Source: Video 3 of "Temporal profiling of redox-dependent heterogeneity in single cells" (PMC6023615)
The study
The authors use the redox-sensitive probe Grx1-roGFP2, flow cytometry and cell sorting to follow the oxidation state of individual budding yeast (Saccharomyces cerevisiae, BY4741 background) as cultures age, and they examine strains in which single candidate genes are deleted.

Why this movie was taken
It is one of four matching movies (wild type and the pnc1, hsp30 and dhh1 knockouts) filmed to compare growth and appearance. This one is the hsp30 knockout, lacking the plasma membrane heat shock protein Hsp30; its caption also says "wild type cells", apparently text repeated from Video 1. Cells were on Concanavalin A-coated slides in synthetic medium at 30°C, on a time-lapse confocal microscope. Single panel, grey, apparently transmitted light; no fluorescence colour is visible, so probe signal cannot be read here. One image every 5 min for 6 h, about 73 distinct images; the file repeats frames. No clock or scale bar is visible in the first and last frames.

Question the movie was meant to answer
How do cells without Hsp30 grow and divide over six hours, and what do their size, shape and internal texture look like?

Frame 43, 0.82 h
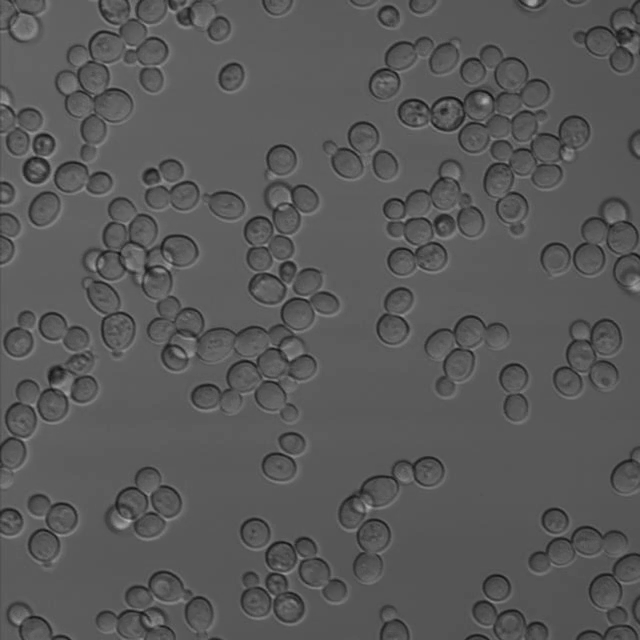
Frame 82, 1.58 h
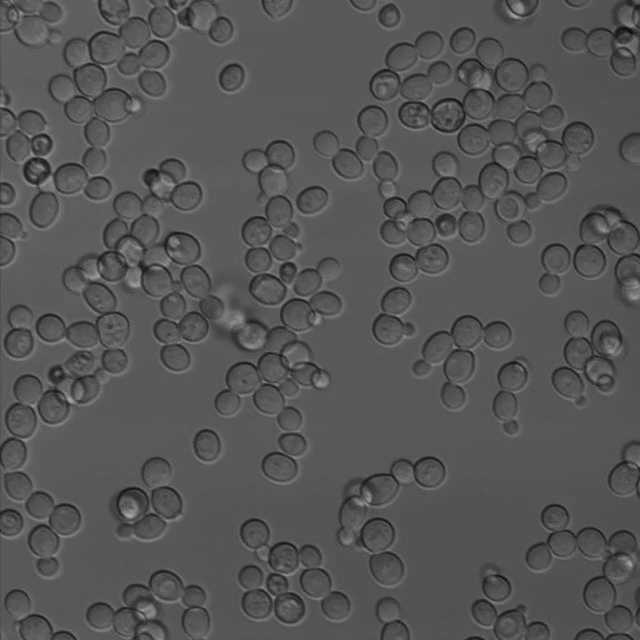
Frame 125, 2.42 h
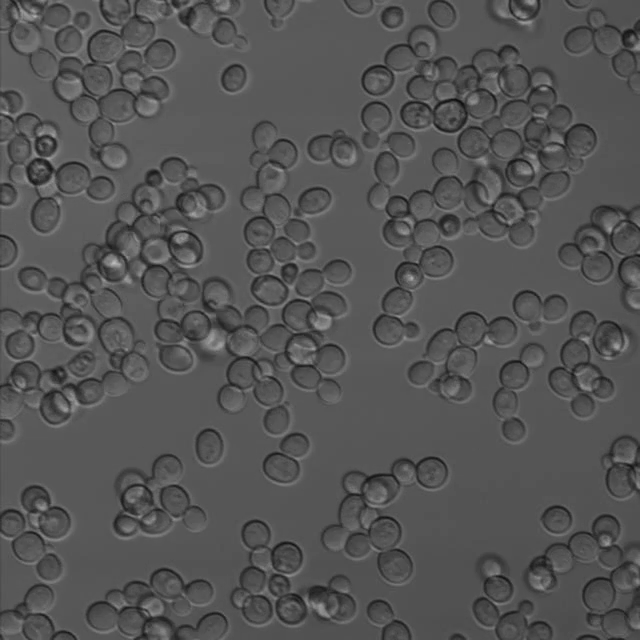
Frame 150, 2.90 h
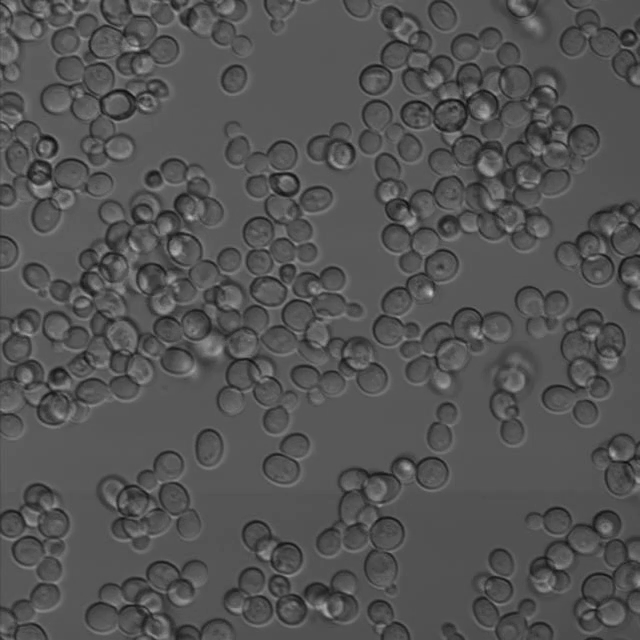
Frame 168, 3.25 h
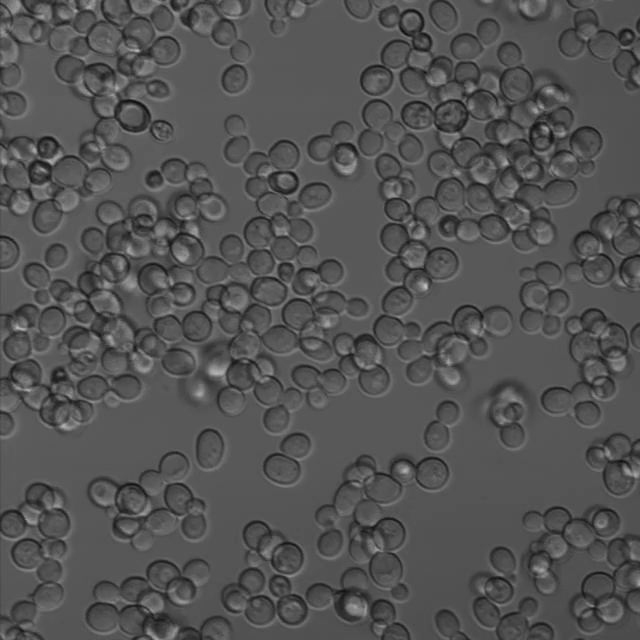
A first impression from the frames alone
Touching cells repeatedly collapse as a pair within one or two images while their neighbours stay intact. Frames: pairs of smooth cells become small, dark or crumpled within about 5-10 min and never recover, and cells touching them keep their form. Established: before septation a mother and bud share cytoplasm, so one breach can drain both, and cells are at risk of lysis at the neck during separation when chitinase digestion outruns chitin repair, as in chs1 mutants in acidic medium. Inference: the fatal breach may lie at the neck or in the bud. A strain with poorly restrained Pma1 could acidify its surroundings and favour this, but nothing here measures pH and no wild-type death rate is available.

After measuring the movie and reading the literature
Yeast mother and bud die together
In this movie 8 of the 14 cell-death events found were clear cases of two joined yeast cells collapsing within the same five-minute step while touching neighbours survived, and the same thing is seen at least as strikingly in the dhh1 movie, so shared death of mother and bud is real here but is not special to loss of Hsp30 and its cause is untested.

Budding yeast grow a bud, seal a septum across the neck, then partly digest it. A hole made then could kill both cells. The first reader saw touching cells die in pairs in the hsp30 movie and suggested a neck breach, perhaps favoured by acid from Pma1. No neck, septum, membrane or pH signal was recorded, so the cause cannot be tested here.

The paired deaths are real. Of 14 hsp30 death events found, 8 are clear pairs in which both cells change between consecutive images, 3 are less clear pairs and 3 have no identifiable second partner. One event listed by the reader was not found. Area fell to 0.67-0.89 in 7 of 8 measured cells and did not fall in one; four neighbours gave 0.94-1.00. Independent deaths would give 8 of 14 pairs with probability of about 1e-12. Three intervals hold two events each, so a shared trigger is not excluded.

In 4 of the 8 clear pairs bud emergence could be traced, and the partner was the cell's own large bud, 60-115 min old.

The sister movies show this is not restricted to hsp30. In dhh1, 13 of about 18 death events are paired; 10 of the 13 show debris and about 4 fold into a V at the neck. pnc1 has one clear pair; wild type has no clear pair and one probable one. Rough rates do not separate hsp30 from wild type (p=0.13-1.0), and hsp30 exceeds pnc1 only with unequal visibility. The Pma1/acid idea has no support.

The best reading is joint drainage of mother and bud around division, with a breach at or near the neck as the likeliest site. Against it: only 1 of 8 clear hsp30 pairs shows debris, dhh1 debris is sometimes off to one side, timing is broad with one case at about 175 min, and some pairs later come apart. A breach elsewhere with joined cytoplasm fits nearly as well. Light may contribute.

The paper reports more 'apoptosis' in dhh1 and unchanged growth in hsp30; neither the passages read nor the figures opened describe paired lysis. Weak lysis of dhh1 is published, and fission yeast Rho1-pathway mutants 'lyse as couples'. This is a new case of a known kind, resting on one movie per strain and incomplete, partly unblinded counts. Osmotic support, lrg1 or cts1 deletion, lower light and a septum marker would test it.

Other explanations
1. Breach elsewhere in either cell while cytoplasm is still joined: explains pairing equally well; about 30%. Not separable here.
2. Hsp30 loss -> overactive Pma1 -> acid medium -> chitinase damage: untested and without support; about 3%. Pairs occur in dhh1 and pnc1. On rough division estimates hsp30 (8-11/838) does not differ from wild type (0-2/222): p=0.13-1.0 over all combinations. It exceeds pnc1 (1/1006; p=0.0018-0.014), but pnc1 cells are stacked and events are easily missed. This does not exclude a modest hsp30 effect.
3. Light damage or another shared trigger: Methods list 405 and 488 nm lasers, and three hsp30 intervals hold two events each. Alone it does not explain why only joined partners die; as a contributor about 20%.
4. Focus, drift or splicing: rejected for the clear events, because neighbours keep size and contrast.
5. Independent coincidence: rejected.
6. Apoptosis (the paper's word for dhh1): no death marker is visible in the movie; one-step paired deflation with debris looks like lysis, but apoptosis preceding lysis is not excluded.

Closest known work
Nearest opened, same strain as the strongest example: PMC5040787. It states that dhh1, ccr4 and pop2 mutants have a weak cell lysis phenotype, that dhh1 raises LRG1 mRNA (a Rho1 GAP) and that lrg1 deletion suppresses the growth defect. Same: dhh1 lysis. Differs: the passages read give no time-lapse and no mother-bud pairing.
Nearest opened for the event itself: PMC8471060, review. Fission yeast rgf3, rho1 and pck mutants 'lyse as couples during cell separation'; in budding yeast excess septum degradation must be balanced by repair through Chs1. Same: paired lysis at separation. Differs: organism and genes.
What is left as new: direct sight of paired mother-bud death in hsp30, and that much of the visible dhh1 death takes this form.
Seen only in search results: PMC5322899, PMC4951512, PMC10468069. Searches found nothing on hsp30 lysis or the chs1 acid-lysis work, which I know only from general knowledge.

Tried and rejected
A darkness-onset detector over all four movies gave 104 candidates, viewed in shuffled, unlabelled strips. Most were stacked or drifting cells, and it misses pale ghosts, so event lists were completed by eye knowing the strain, mainly in dhh1. Counts are minimum counts, not blind, and search effort was not equal across movies.
Wild type is sparser and more defocused; pnc1 and hsp30 are heavily stacked late. Circle counts are approximate, and dhh1 divisions are especially uncertain: 13 events is 16.7% of 78 but 4.7% of 276; the dhh1 excess holds across that range (p<=0.0046 v wild type, p<=0.0027 v hsp30), subject to the unequal search.
An earlier calculation (9 of 10 paired, 1e-18; 10 and 14 events) used a looser list and is replaced by a check. Ring fits showed no shrinkage in 1 of 8 cells. Clustering of events in time was noticed but not tested.

